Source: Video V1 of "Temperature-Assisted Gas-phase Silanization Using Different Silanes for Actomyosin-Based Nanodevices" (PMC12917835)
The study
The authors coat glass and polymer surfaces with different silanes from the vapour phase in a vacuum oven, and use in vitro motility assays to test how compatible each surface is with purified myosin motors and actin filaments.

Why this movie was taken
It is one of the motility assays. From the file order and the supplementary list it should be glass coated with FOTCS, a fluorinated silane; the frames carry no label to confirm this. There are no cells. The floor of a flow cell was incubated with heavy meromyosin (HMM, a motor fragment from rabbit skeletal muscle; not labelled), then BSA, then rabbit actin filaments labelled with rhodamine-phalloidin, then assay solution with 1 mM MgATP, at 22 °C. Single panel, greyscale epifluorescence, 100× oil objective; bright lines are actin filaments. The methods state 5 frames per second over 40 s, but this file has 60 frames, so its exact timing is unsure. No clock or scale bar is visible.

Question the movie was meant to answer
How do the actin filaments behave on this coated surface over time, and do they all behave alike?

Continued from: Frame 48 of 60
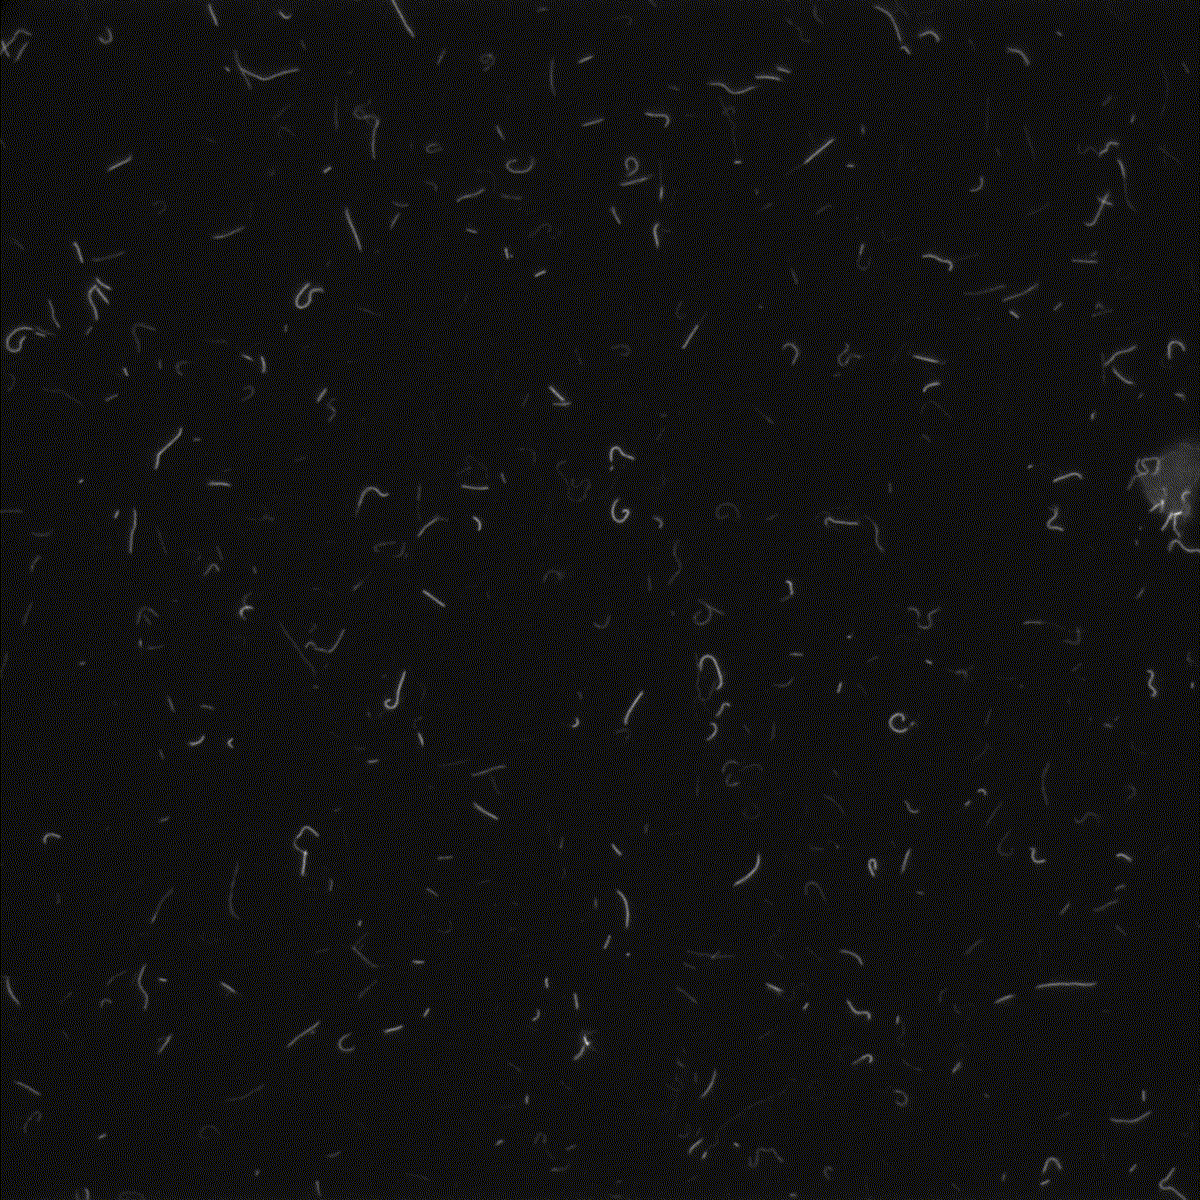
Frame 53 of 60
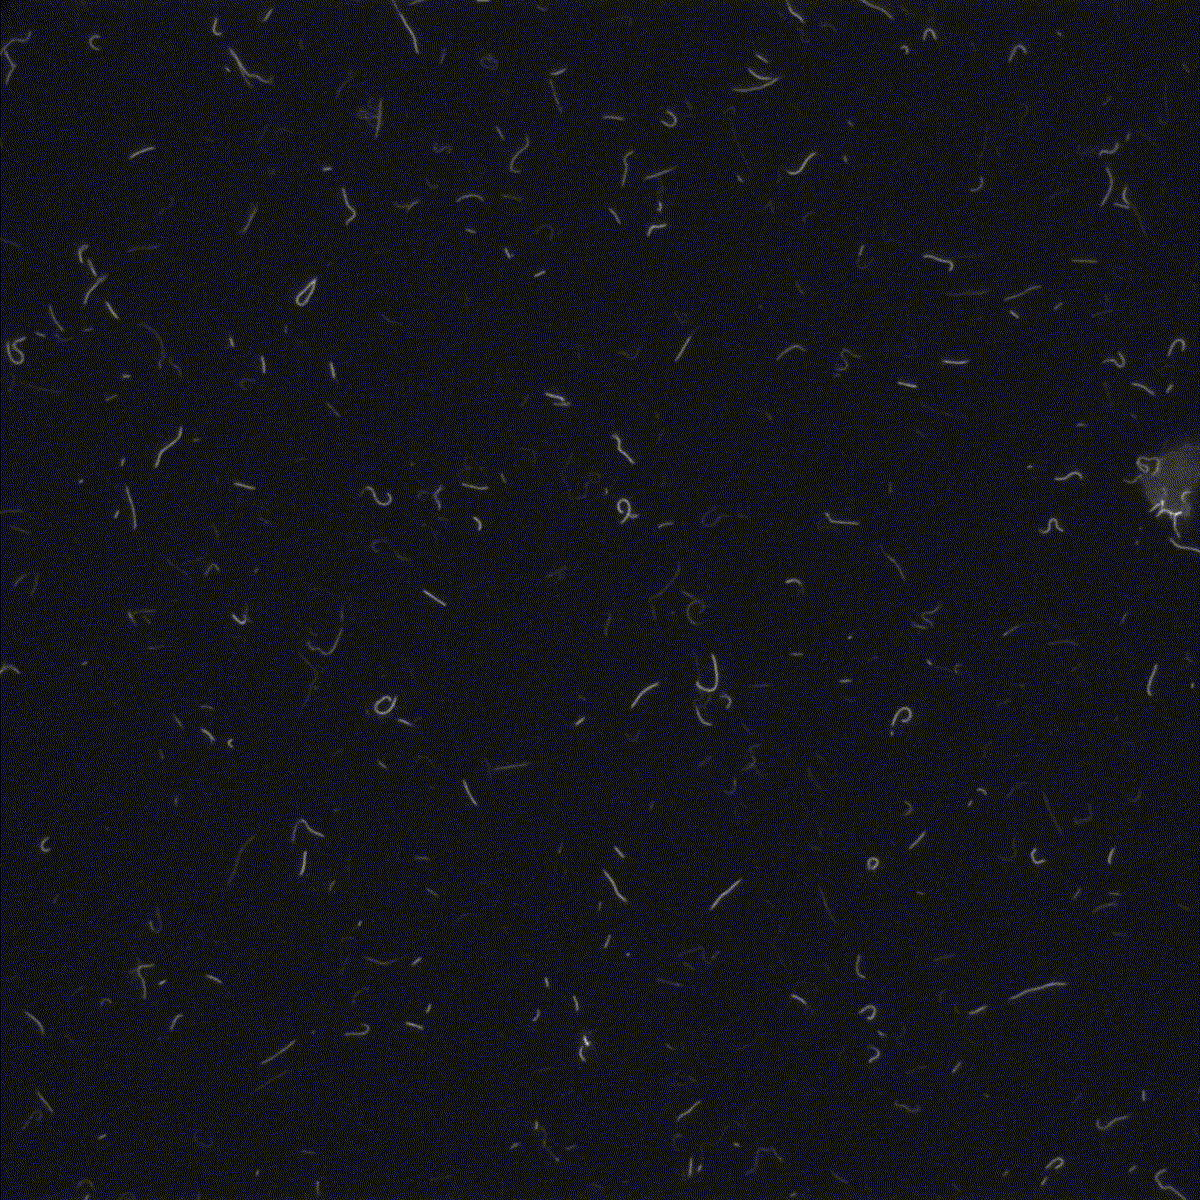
HMM keeps the filaments sliding, and the arching filament now completes its turn. Its body leaves the old arch, runs down as a nearly straight leg, and the front hooks again at the bottom. That is a travelling tip writing a succession of curves. The rod beside it, the one that uncrumpled last time, moves on and bends its front gently, as expected if its hold was brief.

A longer hold also ends. In the lower left, a hooked filament that had writhed in place draws away from a short, straight one beneath it. Clear gaps between them earlier show that they were two filaments, so this is a release rather than a break; the short one stays.

Coiling and uncoiling run side by side. Two hooked filaments draw in their straight tails and close into loops, while a C runs out into a hook with a leg. A small hook that had stayed put rounds into a ring, so circling and a held end both remain possible there. Below the aggregate, a wavy filament straightens into a rod, and two crossed filaments near the top separate.

The straight filament and the L's long arm have not moved, but the short arm has swung back to its first side.

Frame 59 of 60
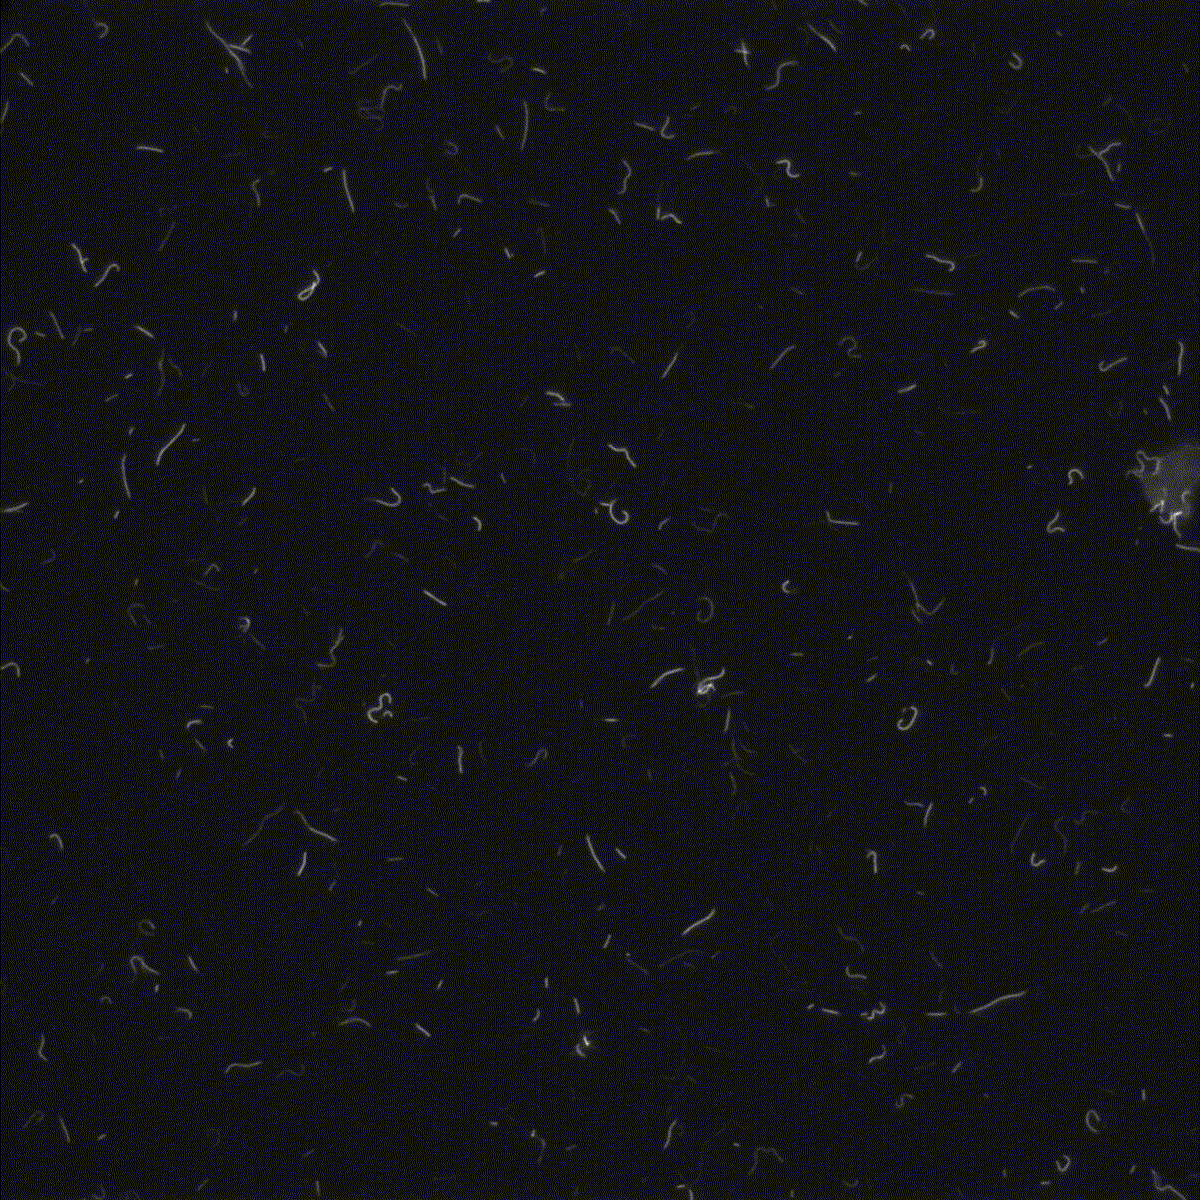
HMM is still driving most filaments near the movie's end, with no obvious general loss of motility. Long, straight filaments in the lower half keep sliding along their own axes. The filament that wrote successive arches feeds its straight leg into its hook and closes a loop, while a short neighbour slides up into the same place. The bright tangle they form is therefore probably two filaments overlapping rather than one tightly wound.

Holds that had lasted from the start are ending. The small ring that rounded up in place opens into a hook with a straight leg, and its tip begins to extend after a long confinement. The hooked filament freed in the lower left straightens and moves off, leaving the short piece behind. Another ring distorts into a wavy coil, while a hooked filament draws in its tail and closes. One small hook crumples with little travel, suggesting a local hold.

The straight filament and the L's long arm remain fixed, and several filaments persist at the aggregate. The surface therefore supports sustained motility, but not uniformly: sliding, temporary stalling and durable attachment coexist, probably reflecting local differences in head activity or actin binding.

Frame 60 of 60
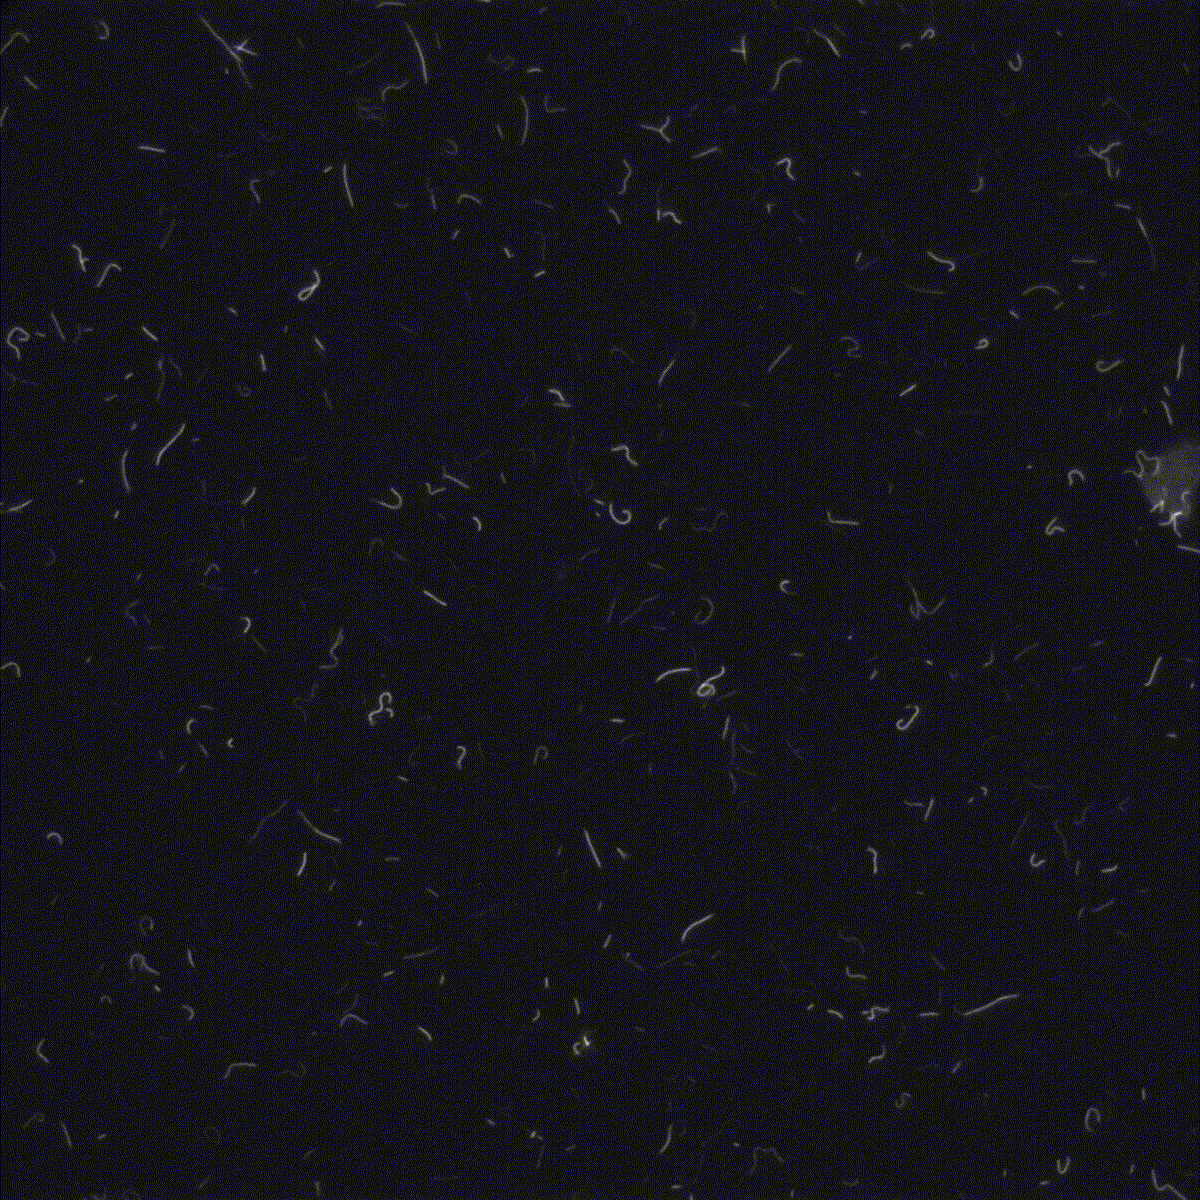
HMM is still moving actin in the last frame, and even this single step is long enough for filaments to advance and change shape. Two long, straight sliders in the lower half each shift a small fraction of their length along their own axis, and one bends its lower end downward, probably as its leading tip steers.

The bright tangle from the last note already shows a clear loop with a tail again, so the filaments meeting there are not jammed into a fixed knot. The elongated ring to its right opens into a hook, while a small hook above the middle closes into a ring.

The straight filament remains fixed to the end. So does the long arm of the L, while its short arm stands up at an angle, held at one part and free at another. The coating thus keeps many HMM heads working, yet some actin stays durably attached. Inactive heads or direct binding to the surface could explain this, and the movie cannot distinguish them.

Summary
Surface-bound HMM heads, powered by ATP, push phalloidin-stabilised actin filaments along their own axes. From frame 1 to frame 60 most filament length kept sliding in many directions. The typical step per frame of straight sliders stayed within about 4% between quarters of the movie and was nearly the same for short and long filaments, so HMM cycled throughout without decline. I give times as frames because the interval is uncertain.

The leading tip usually set the course and the body followed. Coils that wound up by frame 28 were opening by frame 33, and an arching filament wrote successive turns from frames 43 to 53. Filaments that met generally separated, so contact did not lock them together.

Holds lasted very different times. One filament crumpled by frame 43 and was straight again by 48. Another stayed hooked beside the aggregate from about frame 11 to 34, then slid away along its edge. Two sliders stopped near the aggregate around frames 17–24 and stayed to the end. The straight filament never moved; the L-shaped one kept its long arm fixed while its short arm swung to the other side (frames 24–48) and back (by 50), so it is only partly bound.

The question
The filaments do not all behave alike. Most slide and turn, some stall and recover, some reshape without travelling, and a minority stay attached. Over ten-frame windows roughly a fifth to a quarter of the detected filaments, but only about a tenth to a sixth of filament length, stayed in place; short ones did so far more often than long ones. That share did not grow with time. These are estimates, since faint and overlapping filaments are hard to count.

The movie answers the question clearly in kind and roughly in amount. Absolute speeds need a scale and reliable timing. It cannot identify the attachments or attribute them to the coating, whose identity the frames do not confirm. The companion movies of other surfaces also mix sliders and stationary filaments, but differ in filament density and probably timing, so they do not rank this surface.

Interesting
1. A slider stopped near the aggregate, buckled by frame 28, then folded back and forth on one spot to frame 60, returning to similar shapes about every 14 frames. A pinned front with working heads behind is likely, with good confidence, because one point stayed put while the body swung. Simulations of pinned filaments over motors also give rotation and beating (PMC12056559). End-labelled actin would show which end is held.

2. Some holds end. A small hook fixed from frame 1 began to extend at 57–60, and a hooked filament in the lower left parted from a short neighbour at 51–53; earlier gaps (frames 18–26) make breakage unlikely. An inactive head letting go is a guess. Affinity-purifying HMM or blocking inactive heads with unlabelled actin raised the motile fraction on other surfaces (PMC6494787), and would test whether such heads cause the holds here.

3. Filaments attached to the aggregate keep their bases while free ends wave, and several sliders were caught around it. It may contain clustered protein that binds actin locally. Attachment is well supported; the composition, and whether captures cluster there beyond chance, are guesses. Labelled HMM and BSA would test the first, and mapping stops over the whole field the second.

